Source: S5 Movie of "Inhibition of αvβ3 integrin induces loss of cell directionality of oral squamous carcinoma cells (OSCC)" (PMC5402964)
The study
The authors test how DisBa-01, a recombinant snake-venom disintegrin with an integrin-binding RGD motif, affects migration and adhesion of human fibroblasts and oral squamous carcinoma cells on fibronectin.

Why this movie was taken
It belongs to the experiments in which the β3 integrin subunit is overexpressed. SCC25 cells (human oral squamous carcinoma) were transfected with β3-GFP and paxillin-mKO and plated on fibronectin-coated glass (2 µg/ml). Left panel: control, fibronectin only. Right panel: fibronectin plus 2 µM DisBa-01 in the media. Imaging is TIRF, which shows only the zone next to the glass. The signal is the adhesion marker paxillin-mKO, shown as dark on a light background. Red outlines and words are the authors' annotations. The caption says one image every 3 s for 20 min; the printed clock runs from 00:00 to 09:57 (apparently min:s). No scale is given.

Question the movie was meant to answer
In cells overexpressing β3 integrin, how do paxillin adhesions behave over time with and without DisBa-01?

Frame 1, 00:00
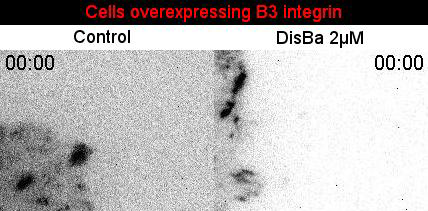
These carcinoma cells hold onto fibronectin through integrins, which bind the RGD site of the matrix outside and, through talin, paxillin and other adaptors, couple to actin inside. In migrating cells generally, small adhesions form behind the advancing edge, and each then either disassembles or grows and elongates as actomyosin pulls on it. Extra β3, which presumably pairs with αv, should shift adhesion toward αvβ3, while α5β1 can still bind the same fibronectin. DisBa-01 carries its own RGD motif, so it can compete for the ligand pocket. The test is whether that changes how paxillin adhesions assemble, persist and turn over.

Both cells are already attached at the start. The control cell has gathered paxillin into a few large plaques, one at its margin and another further in, with smaller, weaker clusters nearby. The DisBa-01 cell also keeps strong adhesions: two dense, elongated ones lie end to end along its edge, probably load-bearing, beside small dots, and a fainter curved cluster sits further along the margin. So the disintegrin has not abolished adhesion here, though time since its addition is not stated. One frame cannot show turnover, and the panels' different backgrounds make comparing paxillin amounts unsafe.

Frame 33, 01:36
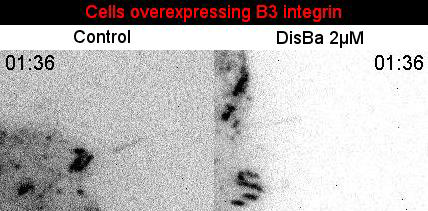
The DisBa-01 cell is building and strengthening adhesions even with the disintegrin present. Its faint curved cluster gains paxillin from the start, roughly doubling within about a minute, and resolves into several short, separate bars. That looks like nascent adhesions maturing, probably as talin-linked integrins cluster and actomyosin pulls them into line. The membrane settling closer to the glass could also raise the signal, but would less easily explain discrete bars. Both older edge adhesions lose paxillin meanwhile: the upper persists but shrinks, losing roughly a quarter of its signal, while the lower narrows and starts to break up.

Both cells also touch the glass ahead of their edges. The DisBa-01 cell has a very faint line there from the start, at first strongest at its outer tip, and the control cell gains a faint, straight streak beyond its marginal plaque from about 01:10. These are probably slender protrusions making first contact.

The control cell keeps its marginal plaque but rearranges it: a lobe separates on the outer side while the main body stays dense. Its inner plaque loses some paxillin. The control adhesions shift together early on, which suggests drift rather than sliding.

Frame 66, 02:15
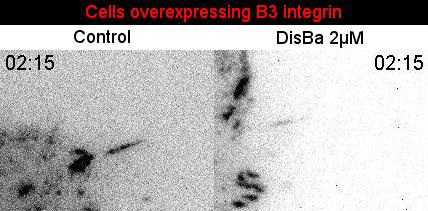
Both cells are now starting a new adhesion ahead of the main body, but the control cell loads its adhesion with paxillin much faster. In the control cell, a barely visible streak beyond the marginal plaque, which the authors mark as new at 01:51, darkens along most of its length by 02:15, with the clearest gain after 01:54. Its straight shape, pointing away from the cell, suggests a thin protrusion, perhaps a filopodium, where integrins engage fibronectin and recruit paxillin at many points. The cell edge, outlined by diffuse paxillin, is also starting to advance beside it, so the protrusion may be being drawn into a broader front.

The DisBa-01 cell has a similar streak, which the authors mark at 02:15, but it gains little and stays faint, mostly along its inner part. Faint diffuse paxillin also spreads between it and the short bars. Competition for RGD-binding integrins could slow its reinforcement, though one cell per condition and different panel contrast make that tentative.

Older sites are steadier: the control plaque and the DisBa-01 cell's short bars persist, while its weakening adhesion loses more paxillin and the stronger one beside it changes little.

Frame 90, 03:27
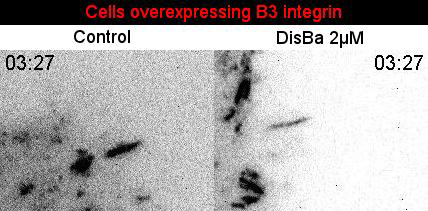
The DisBa-01 cell is now reinforcing its new adhesion, so the earlier contrast with control looks more like slow or delayed loading than failure to mature. Its outlying streak gains paxillin gradually, most clearly after about 02:51, and becomes continuous by 03:27. Enough integrins must still be engaging the matrix to recruit adaptors, perhaps α5β1 or αvβ3 left free by the disintegrin, but paxillin-mKO cannot tell which.

The control adhesion has moved from lengthening to thickening: its width nearly doubles into a dense spindle while its length hardly changes. Diffuse paxillin spreads along both its sides, so the cell edge is advancing over it. In fibroblasts carrying tagged β3 on fibronectin, adhesions along a filopodium likewise enter the advancing lamellipodium and then widen, mainly once it pauses at their outer end (PMC4167701); here widening begins before the edge gets that far. A small cluster, first visible further along the margin at about 02:15, also gains paxillin.

Older sites keep remodelling. The DisBa-01 cell's short bars thicken and partly merge and its strong edge adhesion broadens, its lower end beginning to fork, while the weaker one beside it narrows. The control's marginal plaque persists but changes shape.

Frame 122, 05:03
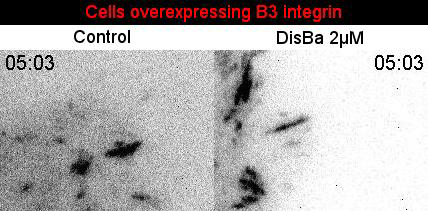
The control cell is now spreading and shifting its adhesion outward: older sites lose paxillin while the newer ones ahead keep gaining it. The diffuse paxillin that marks its edge fills in on both sides of the spindle and reaches its outer end by about 05:00. The marginal plaque, steady until about 04:00, loses roughly a third of its paxillin by about 04:40, leaving a smaller core, and the inner plaque fades. Meanwhile the spindle broadens and grows a side lobe, the small cluster further along the margin strengthens, and a faint spot appears beyond the front from about 04:20. Because losses and gains occur together, bleaching alone cannot explain this; adaptors are probably leaving older integrin clusters, perhaps as load moves to new ones.

The DisBa-01 cell reinforces its outlying adhesion throughout, making it denser and thicker. Faint patches appear on both sides of it within widening diffuse signal, perhaps nascent adhesions under a spreading protrusion. Its older sites show less net loss than the control's: the strong edge adhesion lengthens slightly and the short bars persist, although the weak adhesion beside them keeps fading. Whether the disintegrin slows disassembly cannot be judged from one cell.

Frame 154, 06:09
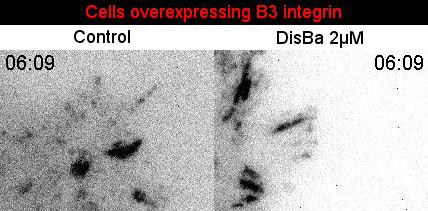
The control cell is starting another round of adhesion formation just ahead of its advancing edge. The faint spot beyond the spindle strengthens from about 05:36 and extends into a thin, beaded line by 06:09, while a fainter streak forms further along the edge; the authors mark both as new adhesions at 05:57. As with the spindle's beginnings, integrins are probably engaging fibronectin at several points along slender protrusions, and diffuse paxillin soon spreads out beneath the line's inner end. The small cluster further along the margin thickens, while the spindle keeps its length and fills in beside its side lobe. The old marginal plaque regains some paxillin by about 05:45, so its earlier loss was partly reversed.

The DisBa-01 cell is now spreading contacts around its outlying adhesion. Faint paxillin extends around the outer end and down one side, with a small cluster strengthening there after about 05:36, consistent with a protrusion widening over the glass. The adhesion itself becomes less dense toward its outer tip, perhaps as adaptors redistribute. Its older bars separate more clearly and lose some paxillin, while the strong edge adhesion changes little, so the disintegrin blocks neither new assembly nor remodelling here.

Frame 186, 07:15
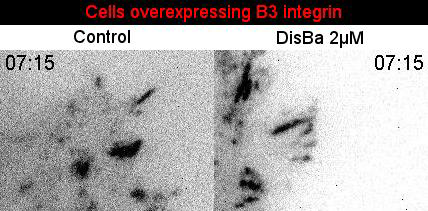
The DisBa-01 cell is now consolidating a row of adhesions along the outer border of its protrusion. The faint paxillin beside the outlying adhesion resolves into three sites, which the authors mark as new adhesions at 06:12. The furthest was already loading and keeps gaining, while the nearest strengthens quickly into a short bar meeting the older adhesion's outer tip; the middle one stays weaker. Separate sites along one border suggest integrins engaging fibronectin beneath a broad front, then being reinforced, probably by actomyosin pull. The outlying adhesion also regains paxillin toward its tip, so its earlier dip was temporary. Behind it, the weak edge adhesion breaks into dots and the older bars shrink somewhat, and a rounded bulge of diffuse paxillin spreads out beside the strong edge adhesion. This cell too now advances and turns over adhesions despite the disintegrin.

The control cell condenses its beaded line into a dense bar: paxillin rises throughout and its two segments join after about 06:42, while the inner part fades to a small remnant. Its spindle loses its inner tail, the old marginal plaque weakens, and faint clusters strengthen beyond the small cluster further along the margin.

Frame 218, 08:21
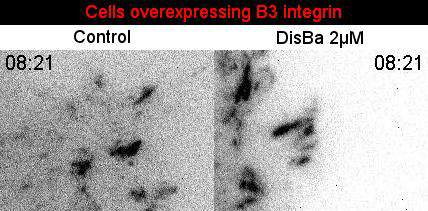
The control cell's newer adhesions have reached a plateau while it starts contacts still further out. The authors mark the spindle, the condensed bar and a small site along the edge as matured at 07:36. The spindle then keeps its length but loses some paxillin, so holding position does not mean fixed composition; paxillin is probably still exchanging. The bar becomes shorter and broader by 08:21 as its inner remnant fades. Diffuse paxillin now spreads past the spindle's outer end, so the cell edge is advancing again after a pause there. A faint line appears beyond the bar from about 08:06, perhaps a new slender protrusion touching the glass. The faint clusters further along the margin fill into a broad patch, while the small cluster behind them and the old marginal plaque weaken slightly, continuing the outward shift.

The DisBa-01 cell keeps reinforcing its protrusion's border: the site nearest the outlying adhesion and the furthest one both become denser, while the middle one stays weak. The outlying adhesion thickens at its inner end and becomes less distinct outward, where faint paxillin extends the border beyond its tip. Maturation thus continues despite the disintegrin, at different rates in neighbouring sites.

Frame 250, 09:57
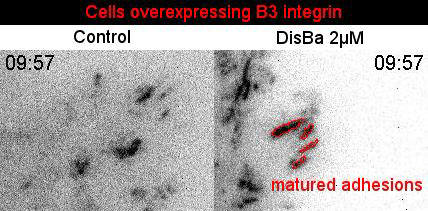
The DisBa-01 cell now organises its protrusion's border into roughly parallel, elongated adhesions, which the authors mark as matured at 09:57 together with the outlying one. The weak middle site becomes a narrow bar by about 08:54 and then persists, while the nearest separates from the outlying adhesion and the furthest spreads its paxillin along a less dense bar. Their shared orientation suggests actin bundles pulling in one direction. The already forked strong edge adhesion opens further into two strands, and faint short streaks form beyond the outlying adhesion's tip.

In the control cell, the faint outer line disappears by about 08:54, so that contact was not stabilised, but two small sites appear just outside the condensed bar, one from about 08:30 and the other after 09:24. The spindle, old marginal plaque and rear patches lose paxillin while the bar largely persists.

Both cells thus renew adhesions outward. The authors' second-round labels run from new to matured in 1 min 39 s in control and 3 min 45 s with DisBa-01. However, the outlying DisBa-01 adhesion also gets its first matured label here although it was dense minutes earlier, so label time does not measure maturation, and one cell each cannot establish slower maturation.

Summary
Integrins in these carcinoma cells grip fibronectin and recruit paxillin, linking the matrix to actin. Adhesions then grow, probably under actomyosin pull, or disassemble as both cells spread outward.

The control cell begins with large plaques (00:00), and by 02:15 loads a thin streak beyond its margin. Its edge, outlined by diffuse paxillin, advances over this streak while it thickens into a broad spindle by 05:03 and older plaques lose paxillin. A second round strengthens from about 05:36 just ahead of the edge and condenses into a dense bar by 07:15. By 09:57 the spindle and old plaque have weakened, and small sites sit beside the bar.

The DisBa-01 cell first strengthens a faint cluster into short bars (within about a minute). Its outlying streak is faint at 02:15, continuous by 03:27 and dense by 05:03, as diffuse paxillin spreads around it. Three sites then strengthen along the border of this protrusion (05:30 to 07:15) and become roughly parallel bars by 09:57. Meanwhile one older edge adhesion breaks up and another persists but forks into strands. The disintegrin therefore leaves spreading, assembly, reinforcement and turnover possible.

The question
The movie answers partly. In both β3-overexpressing cells, paxillin adhesions form, mature and are renewed outward over ten minutes. With DisBa-01, the first outlying adhesion loads more slowly: its middle half of paxillin gain takes at least 100 s, against about 40 to 50 s for the control spindle. The authors' second-round labels run from new at 06:12 to matured at 09:57, against 05:57 to 07:36 in control. Yet other control sites, the small marginal cluster and the patch beyond it, also take about two and a half minutes, and the DisBa-01 cell's short bars strengthen within a minute or so. Sites within each cell therefore differ as much as the two cells do. Older control plaques fade (05:03, 09:57), whereas some DisBa-01 adhesions persist. This is compatible with slower maturation and turnover but establishes neither: there is one cell per condition, contrast differs, the darkest adhesions are partly clipped, and labels are selective. Paxillin alone cannot show that β3 is responsible; a companion movie of SCC25 cells, described without added β3, also shows new adhesions maturing with DisBa-01, again in one cell per condition. In endothelial cells, 1 µM DisBa-01 did not change adhesion to fibronectin (PMC6425665), so persistent adhesion here is not surprising.

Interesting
1. Each cell's first outlying adhesion appears as a long, thin streak before thickening (02:15 to 05:03), as the cell edge advances around it. A filopodium may template it, as described in fibroblasts (PMC4167701). The sequence is clear; the filopodial origin is moderately likely. Imaging actin with myosin-X or fascin, and disrupting filopodia, would test this.

2. The control plaque loses about a third of its paxillin while outer adhesions gain it (about 04:00 to 04:40), then partly recovers by 05:45. Load may transfer between sites, although shared timing does not prove coupling and the recovery argues against a one-way handover. Confidence is moderate for coordination, low for cause. Traction-force microscopy, with laser ablation of a new adhesion, could show whether the older one responds.

3. Neighbouring adhesions in the DisBa-01 cell differ in fate: one edge site fragments while the next persists and forks into strands, and border sites strengthen at different rates. Integrin composition or local tension could differ. The difference is clear, its cause a guess. Imaging β3-GFP with α5β1 labelling, paxillin FRAP and a tension sensor would separate these, while washing DisBa-01 in and out would test its role.

